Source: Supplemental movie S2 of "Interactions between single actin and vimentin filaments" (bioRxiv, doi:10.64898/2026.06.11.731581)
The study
The authors use purified proteins, with no cells and no crosslinking proteins. Four optical traps in a microfluidic chamber hold four streptavidin-coated polystyrene beads (about 4.4-4.8 µm). One bead pair carries a vimentin intermediate filament and the other an actin filament. The two are crossed in one focal plane and moved relative to each other while force on one bead is recorded.

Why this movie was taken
It is an example of configuration 1, with a phalloidin-stabilised actin filament (ATTO488, shown cyan to green) held vertically and a vimentin filament (ATTO647N, red) held horizontally. The vertical bead pair is moved up or down at about 0.27 µm/s, with 1 s pauses between displacements; the horizontal pair is not actively moved. Beads also appear as coloured rings. Confocal imaging, single panel; the printed clock runs from 56.71 to 91.82 s, about 2.7 s per frame. Scale bar 5 µm. The exact measuring buffer for this movie is not stated.

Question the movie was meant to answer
What happens to the two filaments, in shape and integrity, as one is moved across the other?

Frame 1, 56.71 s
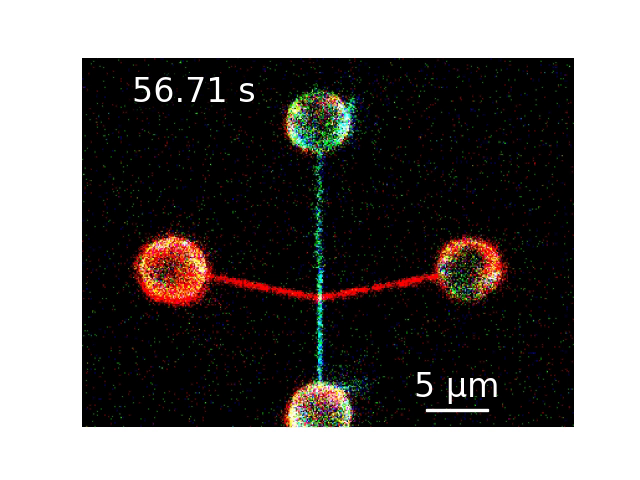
This is a two-filament contact assay: purified actin and vimentin, each strung between trapped beads, cross with no crosslinking protein to join them. In cells, linkers such as plectin can couple these networks (PMC4712781), so the experiment asks whether the bare filaments can hold each other, and which yields, slips or breaks when pulled. From other work, phalloidin-stabilised actin is stiff but ruptures at small strain, whereas vimentin stretches far more, softening above about 15% strain as its subunits' alpha-helices unfold (PMC10273143).

The actin beads move along the actin filament's own axis. A filament that slid freely would pass lengthwise over vimentin and leave it straight. Instead, vimentin is already loaded: it forms a shallow V whose tip lies exactly at the crossing, drawn about 2 µm toward the lower actin bead. The contact is therefore resisting sliding and passing force from actin to vimentin, through either a bond or strong friction; one frame cannot separate these. Vimentin's straight arms indicate tension. Actin's two arms differ: the one between the contact and the lower bead is thin and very straight, while the upper one wavers several times more. The lower arm therefore probably carries most of the pull, and the contact hands it to vimentin rather than to the rest of the actin. Both filaments are continuous between their beads. The displacement was probably made before this frame, by moving the actin pair downward.

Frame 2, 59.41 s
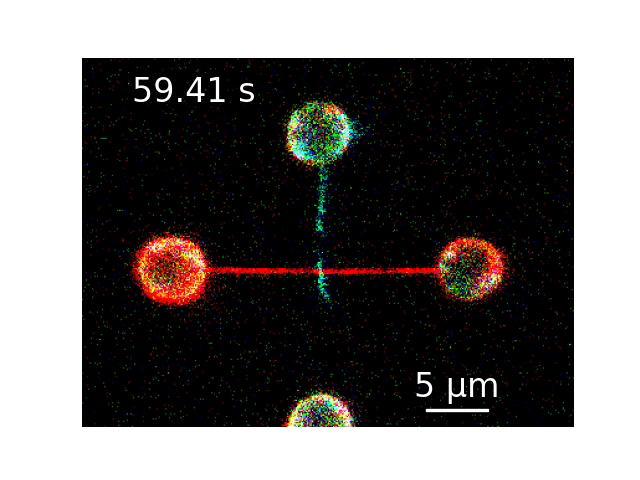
The contact has outlasted the actin: the actin filament has ruptured while vimentin survives. Both actin beads moved about 1 µm further down, supporting the earlier guess about direction. The actin between vimentin and the lower bead carried the load that bent vimentin, and it now ends freely, 2-3 µm below the crossing. Vimentin, freed of this load, has sprung back to a straight line, continuous between its beads, so its deflection was elastic.

The loaded lower arm was nearly 7 µm long, so a tail this short argues against simple detachment from the lower bead, though actin outside the focal plane would be missed. The distance from the upper bead's edge to the crossing fell from about 11.5 to 8.6 µm as vimentin recoiled and the bead moved down. Two readings fit. If the contact held its original place on actin, about 3 µm of slack must now lie between vimentin and the upper bead, and the filament broke 2-3 µm below the contact. If actin instead slid through the contact, there is little slack and the break was nearer the contact. The gap of about 2 µm in the actin just above vimentin fits a slack loop leaving the focal plane, which favours the first reading; a second break there is possible but not needed. The bent free end fits loss of tension.

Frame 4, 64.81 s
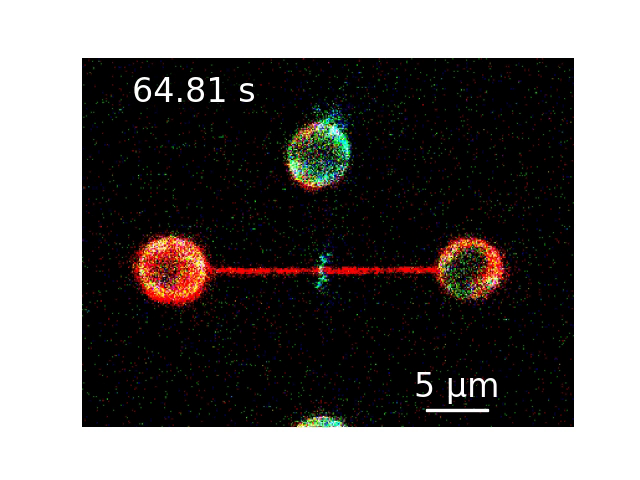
A short piece of actin persists at the crossing, which favours real adhesion between bare actin and vimentin over friction alone. The actin leading up to the upper bead is no longer visible. The bead moved almost 2 µm toward vimentin, yet the piece stayed at the same place on the vimentin filament while its free arms bent and reoriented, as expected for thermal motion about an anchored point. With no visible tension pressing the filaments together, simple friction would hold it poorly, although entanglement remains possible.

Vimentin stays straight and continuous, so the moving actin beads no longer load it appreciably. Whether the piece is isolated cannot be read from this view. Only about 6.7 µm now separates the upper bead's edge from vimentin, against about 11.5 µm of actin that spanned it under load. If that actin is still attached, almost 5 µm is slack and must loop or sway out of the thin focal plane, so it would look absent without having broken. A second break would look the same but needs a separate cause, such as recoil or light damage. Renewed pulling away from vimentin should tell them apart. The piece's visible length, now about 3 µm, may be shortened by tilt out of focus.

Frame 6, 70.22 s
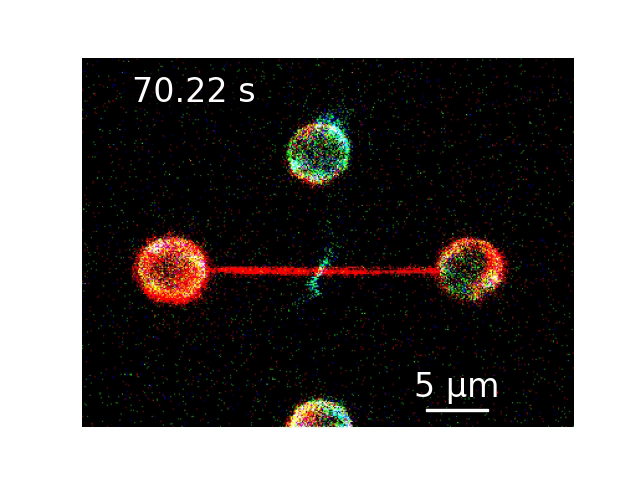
The actin at the crossing remains anchored to vimentin while both actin beads reverse direction and begin moving up, by about 0.8 µm between the last two time points. The crossing stays within about 0.2 µm of its earlier place along vimentin, and vimentin remains straight and continuous. A taut link to either bead should have pulled the contact or re-bent vimentin, so the contact now persists without visible load, which further favours adhesion over tension-dependent friction.

The visible actin arms swing and bend on both sides of the contact. The piece first looked only about 2 µm long, mainly above vimentin, then reappeared on both sides with at least 4 µm visible and faint ends beyond. Actin did not regrow: the arms moved through the focal plane, so the earlier apparent length of 3 µm was an underestimate. This looks like thermal fluctuation about a pinned point, perhaps with some flow. It also shows how easily slack actin disappears from view here. The faint upper end reaches toward its bead, so a slack, defocused tether to it is quite possible.

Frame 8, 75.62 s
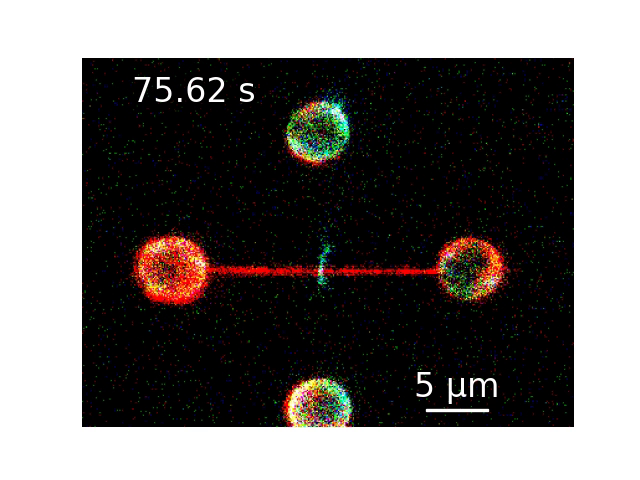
The actin remnant keeps its hold on vimentin while the actin beads retract: both beads moved up about 1.7 µm, yet the crossing shifted along vimentin by no more than about 0.1 µm, and vimentin stayed straight and continuous. Vimentin therefore still carries no measurable load from the beads, and the contact has survived without visible tension, as expected if the bare filaments adhere directly. Vimentin binds microtubules directly through hydrophobic and electrostatic effects (PMC8213705); similar forces may act here.

The actin swung from oblique to nearly perpendicular to vimentin, so the contact probably fixes a point but leaves the arms free to pivot. The visible arm below vimentin shortened from about 2 to 1 µm, while the upper arm changed little. Tilt out of focus could explain this, but a small upward slip through the contact is also possible. A faint trail still points from the upper arm toward its bead, so a slack tether remains possible; further retraction should pull such a tether taut and bend vimentin upward.

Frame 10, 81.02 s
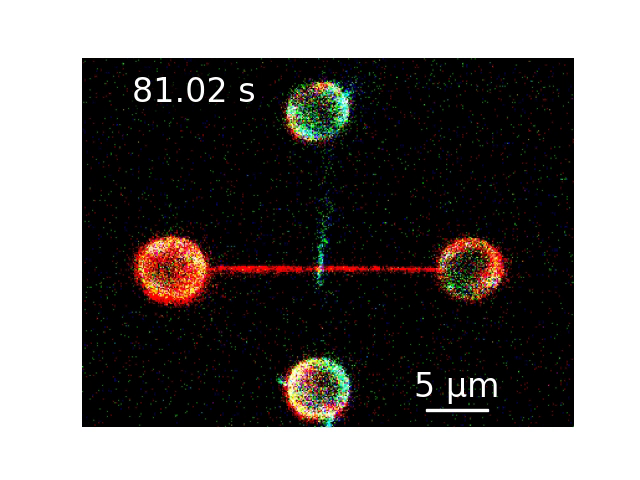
The retracting actin beads are drawing out slack in an actin remnant that probably still runs from vimentin to the upper bead. As both beads rose another 1.7 µm, the visible actin above the crossing lengthened from about 2 to 5-6 µm, first curved and then nearly straight, with a very faint trail on to the bead. Actin did not regrow: pulling brought slack actin into focus. One break, below the contact, therefore accounts for everything seen so far, although the faint stretch leaves continuity unproven.

The lower arm stays just over 1 µm long, giving no sign of slip through the contact. The upper bead's edge is now about 10.5 µm from the crossing, roughly 1 µm short of the distance when actin was first loaded, so if the contact holds the same point on actin, that much slack is left. Vimentin is continuous and nearly straight, but has risen by about 0.2 µm, slightly more than it wandered while unloaded. This is probably the first trace of pull through the straightening actin. The evidence for adhesion without load still stands for the earlier time points. Further retraction should bend vimentin upward, slide the contact or break something.

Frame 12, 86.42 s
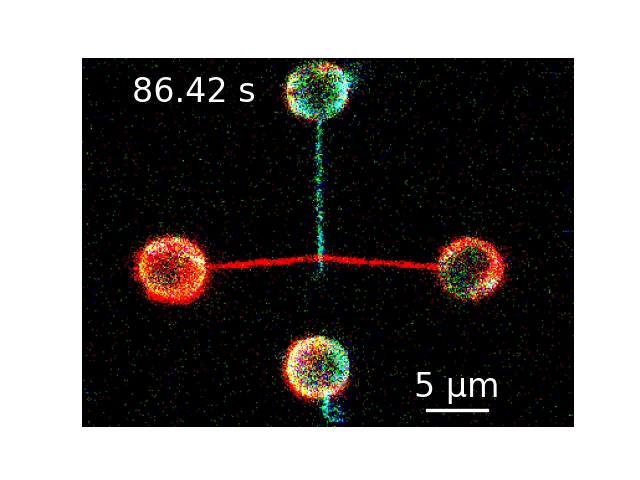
The actin remnant has become taut and now pulls vimentin upward through the original contact, meeting the prediction from the last note. Actin runs straight and continuously from the upper bead to vimentin, confirming one connected remnant and ruling out a second break between them. As the actin beads rose about 0.8 µm, vimentin first bent by only about a further 0.3 µm while the slack disappeared; with the next 0.8 µm it followed by about 0.6 µm, ending as a shallow inverted V about 1.1 µm above its relaxed line. The bead-to-crossing length grew by about 0.8 µm, far more than actin could stretch without breaking, so it reflects recovered slack. That length has returned to about 11.5 µm, its value before the rupture, so the contact appears to hold the same place on actin.

Below the crossing, actin ends freely, and this tail stays a little over 1 µm long in focus, so there is no clear slip. Nothing below it pulls actin against vimentin, yet the contact now bears load in the opposite direction. This strongly favours direct adhesion, although a loop or entanglement could also hold. Both filaments remain intact at this load.

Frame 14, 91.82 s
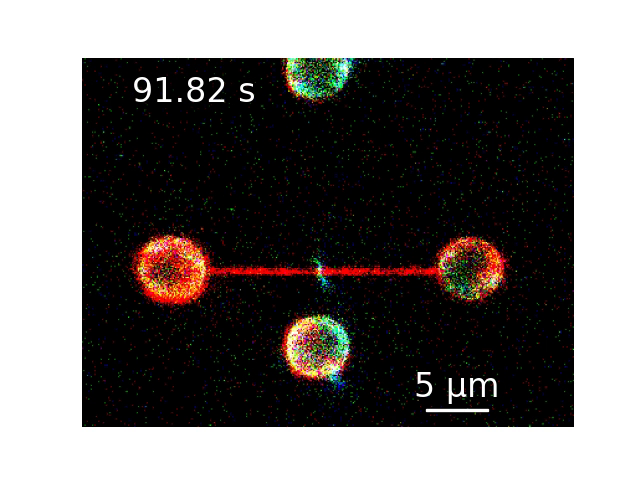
Actin has failed a second time, while vimentin and the contact survive. As the actin beads rose another 0.8 µm or so, the contact first lifted vimentin by almost the same distance, to a peak about 1.8 µm above its relaxed line, so the taut actin transmitted the pull with little slip. Then the load vanished: vimentin returned to a straight, continuous line, within 0.1 µm of where it lay before, again showing elastic recovery.

A piece of actin about 3 µm long stays at the crossing, roughly 1 µm above it and 2 µm below. Unlike the earlier apparent gap, hidden slack cannot explain this one: the upper bead is now about 2.5 µm farther from the crossing than when actin was taut, and the tail below vimentin has not been drawn in to make up the difference. Actin therefore probably snapped above the contact, although release from the bead, with the rest out of focus, is possible.

The persisting, tilted piece, now without visible tension or tether, strengthens the case for direct adhesion; a local entanglement is not excluded. In these two pulls actin, or its bead attachment, was the weak link.

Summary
Two purified filaments, actin and vimentin, cross without any crosslinking protein, and moving the actin beads tests whether bare contact can pass force. At 56.71 s actin, pulled downward along its own axis, holds vimentin in a V about 2 µm deep; only the actin arm below the contact is fully taut, so the contact takes the load. By 59.41 s actin has ruptured below the crossing and vimentin has sprung straight.

The actin remnant stays on vimentin from 64.81 to 75.62 s while its arms swing. It looked like an isolated fragment, but was slack actin still tied to the upper bead, largely out of focus. The beads reverse by 70.22 s and draw out most of this slack by 81.02 s, when vimentin just begins to rise. By 86.42 s the taut remnant lifts vimentin into an inverted V, which reaches about 1.8 µm before the last frame. By 91.82 s actin has failed again, probably by snapping above the contact. Vimentin is straight and continuous, with a short actin piece still attached.

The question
In shape, vimentin bends into a V at the contact, in whichever direction actin is pulled, and recovers its straight line when actin fails. Actin is straight in the arm that carries load and becomes slack and curved without it. In integrity, actin fails twice, while vimentin and the contact survive.

The movie answers this clearly for this one pair: 56.71 and 59.41 s show the first loading and break, 86.42 and 91.82 s the second. It is not the only outcome: in the paper's movie S1, with very similar geometry and probably the same pair, vimentin is drawn down at least 2.3 µm and then springs back while actin stays whole, so there the contact let go. The mechanism is answered only partly. Holding without visible tension (64.81-75.62 s) and under reversed load favours direct adhesion over simple friction, but entanglement remains possible. Forces are not shown, and detachment from the upper bead at the second failure is not excluded.

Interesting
1. The contact keeps its place on both filaments. Along vimentin it moved less than 0.2 µm in the whole movie. The taut bead-to-contact actin length was about 11.5 µm both before the first rupture and after reversal, within about 0.3 µm once bead motion during each scan is allowed for, while the free arms pivoted. This could mean a small, hinge-like adhesion. Fairly sure of the persistence, unsure of the chemistry. Test: vary salt, magnesium or detergent, as was done for vimentin and microtubules (PMC8213705), and measure rupture force and lifetime.

2. Actin's breaks were probably not exactly at the contact. The first left a tail of 2-3 µm on a loaded arm of nearly 7 µm; the second left about 1 µm visible above the contact, which tilt may shorten. Sharp bending at the contact is therefore not an obvious cause; a weak spot, light damage or simple overload could act. Moderately sure for the first break, less for the second. Test: map many break sites at different light doses, with uncrossed actin as a control.

3. Contact and actin seem to have similar strength. Vimentin was bent at least 2.3 µm when the contact released in S1, at least 2.1 µm before the first actin break and at least 1.8 µm before the second, so which fails first may be chance. Vimentin survived although the shallow V geometry should give it roughly three times the tension in actin. Its added strain was only about 1.5-2%, well below the roughly 15% where helix unfolding begins to soften it (PMC10273143). Fairly sure of the geometry. Test: combine recorded forces with the angles and pull further using stronger actin bundles.

